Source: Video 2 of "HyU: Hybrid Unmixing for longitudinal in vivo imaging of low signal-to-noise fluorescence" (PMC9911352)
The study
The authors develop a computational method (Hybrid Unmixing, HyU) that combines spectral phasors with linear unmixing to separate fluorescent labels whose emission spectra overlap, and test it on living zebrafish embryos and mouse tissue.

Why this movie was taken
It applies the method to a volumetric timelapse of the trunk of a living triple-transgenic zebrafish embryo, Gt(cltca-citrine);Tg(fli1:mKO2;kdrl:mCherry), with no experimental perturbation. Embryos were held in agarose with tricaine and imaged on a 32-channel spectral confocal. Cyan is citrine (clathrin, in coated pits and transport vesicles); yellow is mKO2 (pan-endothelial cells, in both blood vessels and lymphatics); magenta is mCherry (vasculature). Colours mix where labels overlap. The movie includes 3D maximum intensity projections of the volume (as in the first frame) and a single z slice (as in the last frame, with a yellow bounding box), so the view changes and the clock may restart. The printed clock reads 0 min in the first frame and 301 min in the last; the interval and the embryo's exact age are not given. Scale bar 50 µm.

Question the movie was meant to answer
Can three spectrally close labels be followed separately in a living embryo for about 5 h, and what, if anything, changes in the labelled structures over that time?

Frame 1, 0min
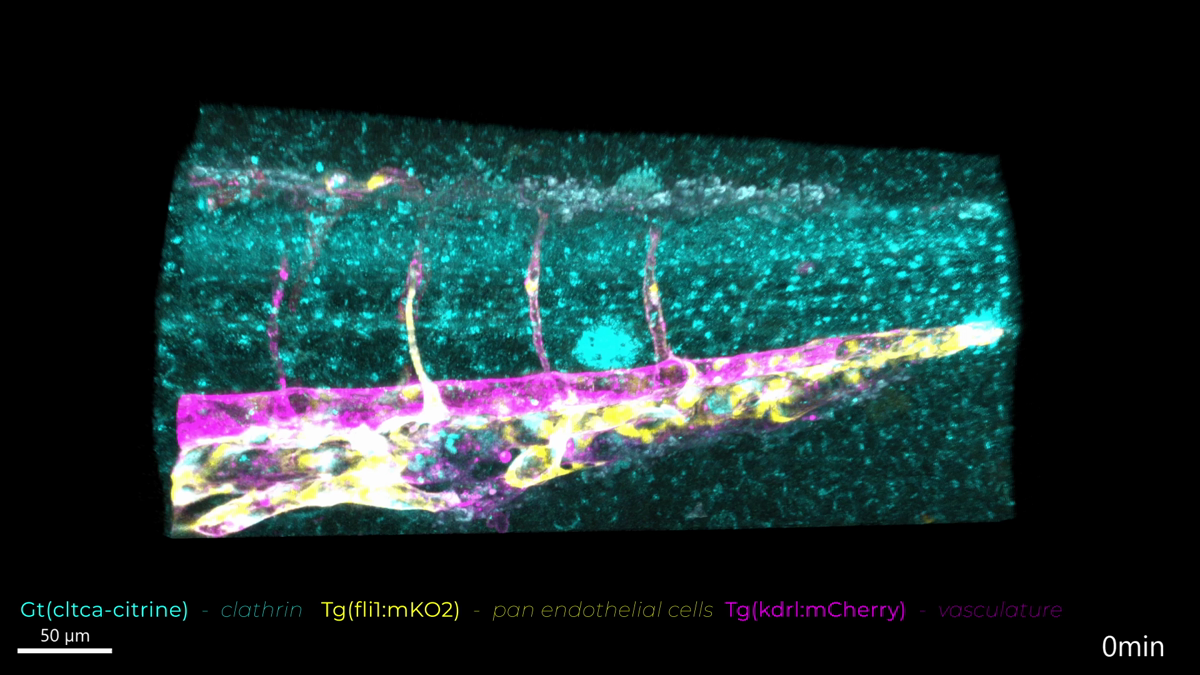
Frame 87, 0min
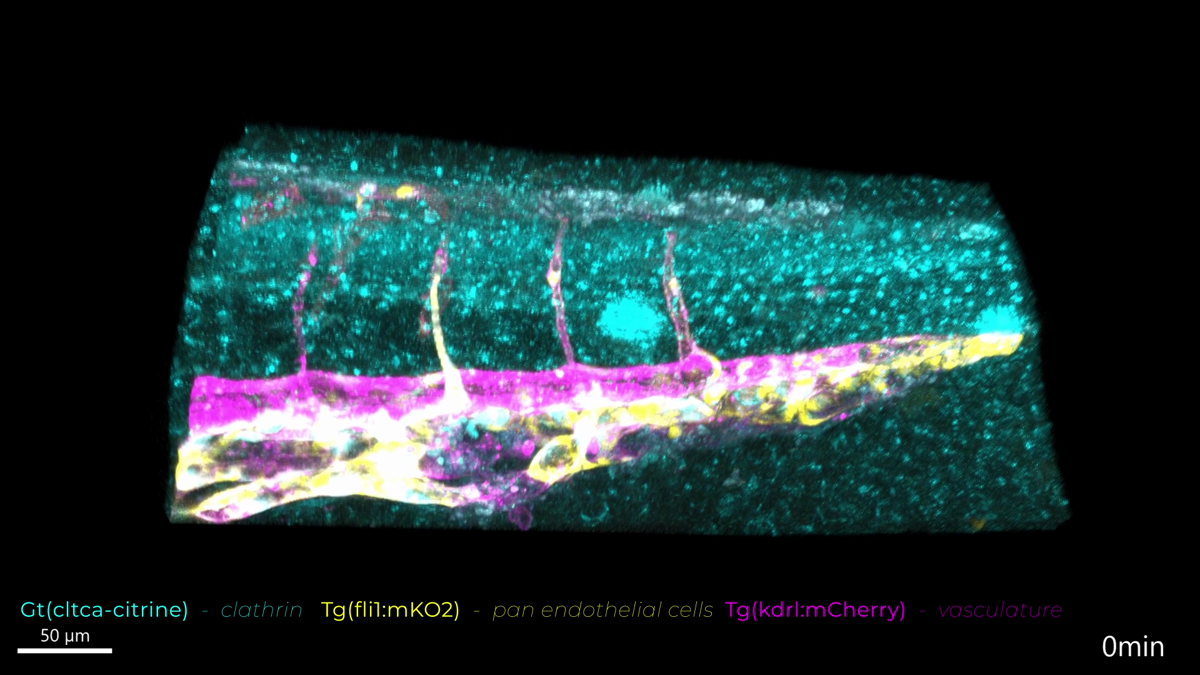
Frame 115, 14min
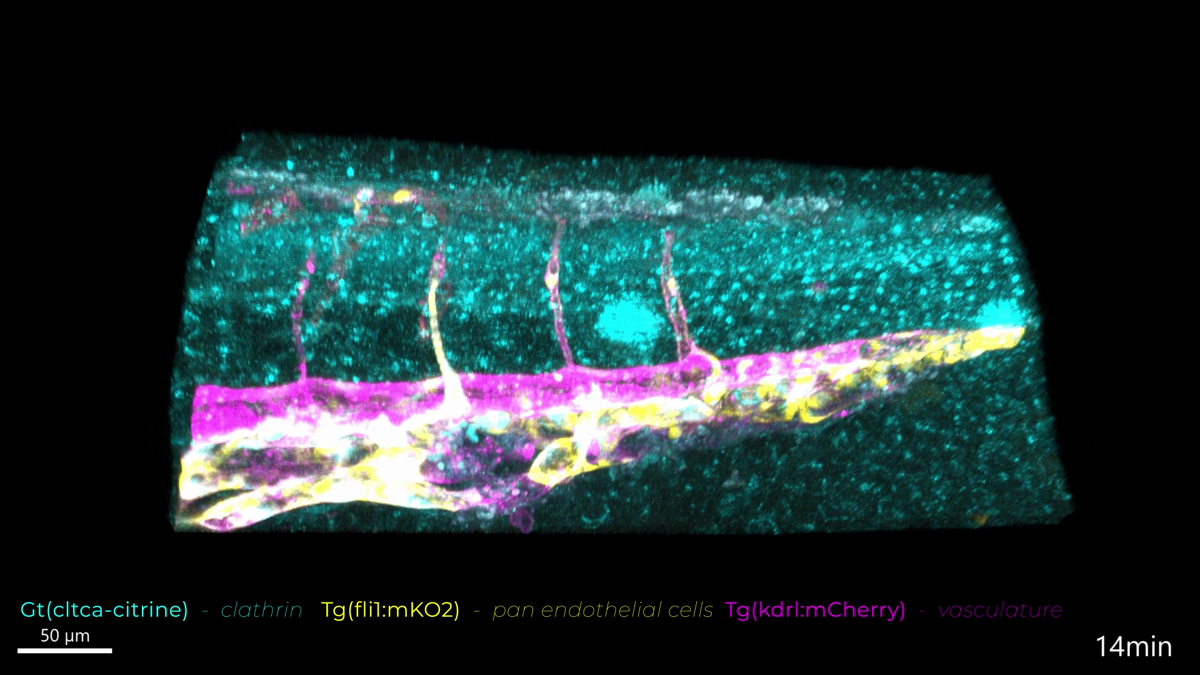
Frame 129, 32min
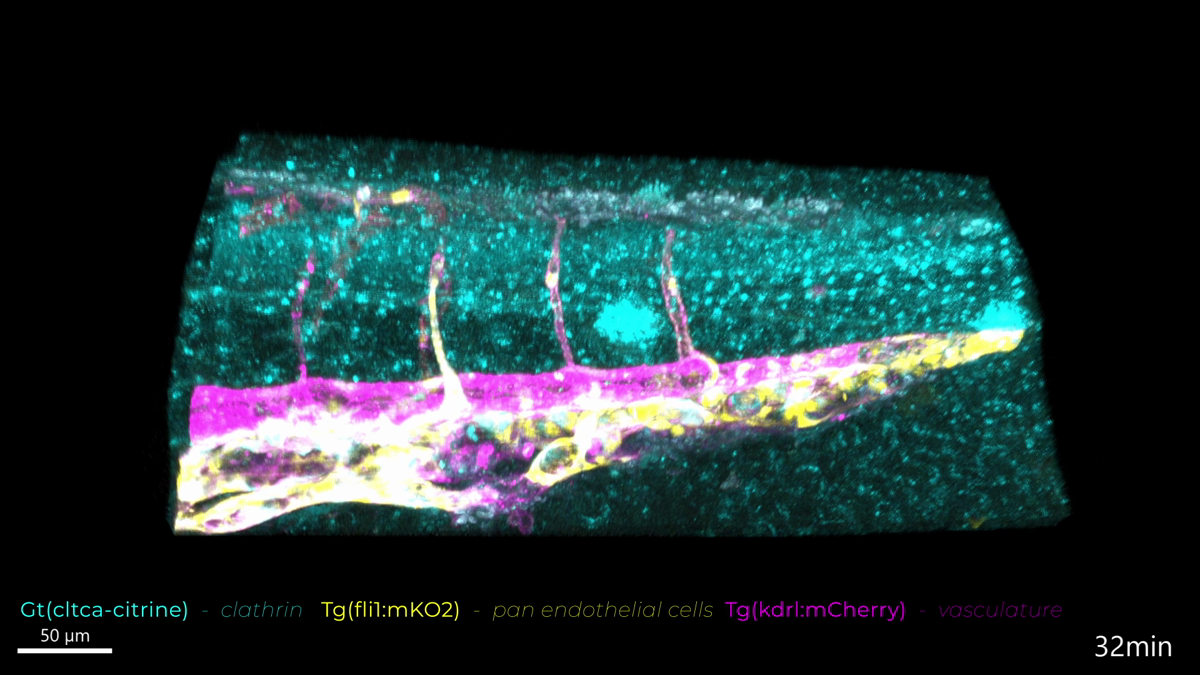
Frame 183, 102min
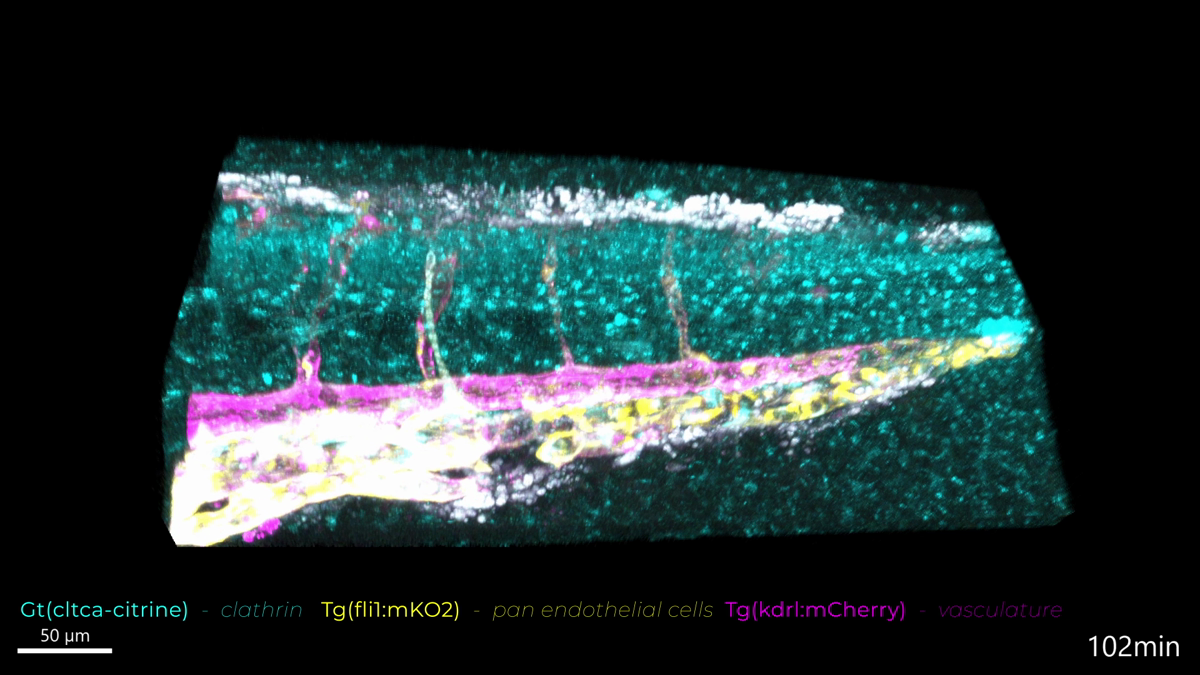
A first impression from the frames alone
A kdrl-positive plexus pocket fragments, empties and becomes a granule-filled dark space. Seen: at 0 min the pocket holds a diffuse kdrl haze, small kdrl-positive spots and a hollow ring at its ventral edge. By 32 min the spots are fewer and larger. Granules appear beneath it by about 43 min. From about 163 min to the end, the slice shows a dark, granule-containing space in nearly the same place relative to the vessel root. Surrounding plexus stays labelled, so uniform bleaching does not explain it. Inference: a venous side-channel may be pruned, with fragments gathered by phagocytes or incorporated into larger bodies. A pigment cell entering the site and absorbing light, or an opened lumen, could look the same. Plexus pruning is established in zebrafish; a link between pruning, kdrl-positive fragments and pigment-like granules at one site is not explained by the background.

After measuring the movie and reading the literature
Vein-network gap widens; local vessel breakup not shown
In one young zebrafish a gap already present in the tail vein network widens while red-labelled material fades across the whole network, and bright granules also appear along the back, so nothing shows that a vessel broke up at that spot and left the granules behind.

In one larva, a hazy pocket of the ventral tail plexus carries only the kdrl reporter at the start, with small spots and a hollow ring below. The material disappears, a dark space stands nearby, and white granules surround it. The first reader joined these into one story of a breaking vessel whose debris becomes granules. Each part can be seen; the join is untested for cause and fails the tests possible here.

Volumes change only about every 20 min. After registration the dark space is already present in the first volume, beside the haze: 918 dark pixels in the slice box at 0 min, 633 at about 82, 1434 at about 180 and 759 at the end. The growth is real but not steady. The hazy area fills with labelled plexus rather than turning dark. An mKO2-positive band later lies along the ventral side of the gap. I first thought the neighbouring loop withdrew; its measured tip moves forward and then back. One of two other movies has a similar, lasting hole, and changing meshes are documented in younger fish.

The kdrl-only signal of the pocket falls from 948 pixels to none by about 180 min. It is not special: by then 4 of 4 pocket tiles and 9 of 10 other plexus tiles keep 0.23 or less of their starting signal, and 8 of 8 aorta segments keep 0.20-0.50. Plexus tiles thus fade more than the aorta, inside and outside the pocket; colour mixing and saturation contribute. Spots do not become fewer and larger in the slice by 32 min, although the projection shows one larger body.

The granules mix white, as pigment autofluorescence or reflection would. Between volumes 2 and 3 they rise in 7 of 11 dorsal segments, where no vessel is seen breaking up. By volume 6, 9 of 11 dorsal and 5 of 7 ventral segments have risen. One result goes the other way: ventrally, the only segment to rise as early as volume 3 is the one under the pocket, so a local trigger is not excluded. Granules in the gap hold position less well than those below it (27-86% against 67-100% matched), which leaves a lumen or moving cell possible. The gap is never darker than adjacent fin in 15 of 15 volumes, so absorption is not required, though partial absorption remains possible.

Fig. 4c of the paper shows this region without comment. Aortic narrowing from 21 to 14 µm raises failing perfusion as a further cause. A flow tracer, macrophage and pigment markers, and unsaturated stacks are needed.

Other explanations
A. Side branch pruned, fragments become granules: about 6%. For: kdrl spots, one larger body, and the early granule rise confined ventrally to the pocket segment. Against: gap pre-exists, 9 of 11 dorsal segments gain granules, no spot-to-granule transfer seen, 20-min sampling.

B. Local pruning or departure of kdrl-positive cells, independent of granules: about 15%. For: spots and ring do disappear. Against: 9 of 10 other plexus tiles lose as much kdrl-only signal by ~180 min, and several match the pocket at ~101 min.

C. Pigment cell absorbing light: about 12%. For: granules with dark outlines inside the gap. Against: pocket never darker than fin in 15 of 15 volumes; gap precedes bright granules. Fin is a poor brightness standard, so partial absorption of a brighter plexus is not excluded.

D. Opened lumen: about 15%. For: later bordered by mKO2; granules in the gap are less stably placed (27-86% matched within 4 px between volumes, chance 14-30%) than in the strip below (67-100%, chance 18-24%), so my earlier belief that they are fixed is withdrawn. Against: no direct evidence of flow.

E. Focus or z displacement: about 10% as sole cause. The projection shows the same gap; z drift was not measurable.

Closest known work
Nearest opened: PMC10706262 (passages). It tracks pillars and meshes in the zebrafish caudal vein plexus; 39 of 62 larger meshes grew by more than 50% between 28-32 and 44-48 hpf, and meshes reshape and merge. Same: a dark mesh in this plexus changing size. Differs: younger fish, no kdrl spots or granules. Left as new: at most one example in an older larva (listed 5 dpf).
PMC6026200 (passages): plexus holes as pillars and meshes that fuse. Younger.
PMC8318303 (passages): caudal vein forms by pruning through endothelial rearrangement, 32-72 hpf. No granule link.
PMC5378338 (abstract and introduction): flow-driven regression of the dorsal caudal vein plexus.
PMC6031709 (not opened, abstract): endothelial apoptosis in brain vessel pruning.
PMC9911352: source paper.

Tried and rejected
Clock ticks as sampling times: rejected. First dorsal box missed the stripe, redrawn in a check and replaced by segments in a check. mKO2 band tip tracking was unstable (577, 525, 523, 560, 568, 585 px), so no growth rate. Loop withdrawal: not supported by its tip positions. Fixed granules in the gap: not supported. Claim that the pocket loses kdrl specially fast: tested by tiles and dropped. Fixed aorta box drifted off the vessel, replaced in a check. Last two projection volumes are dimmed or rescaled. Literature searches found no paper on these granules under this imaging.

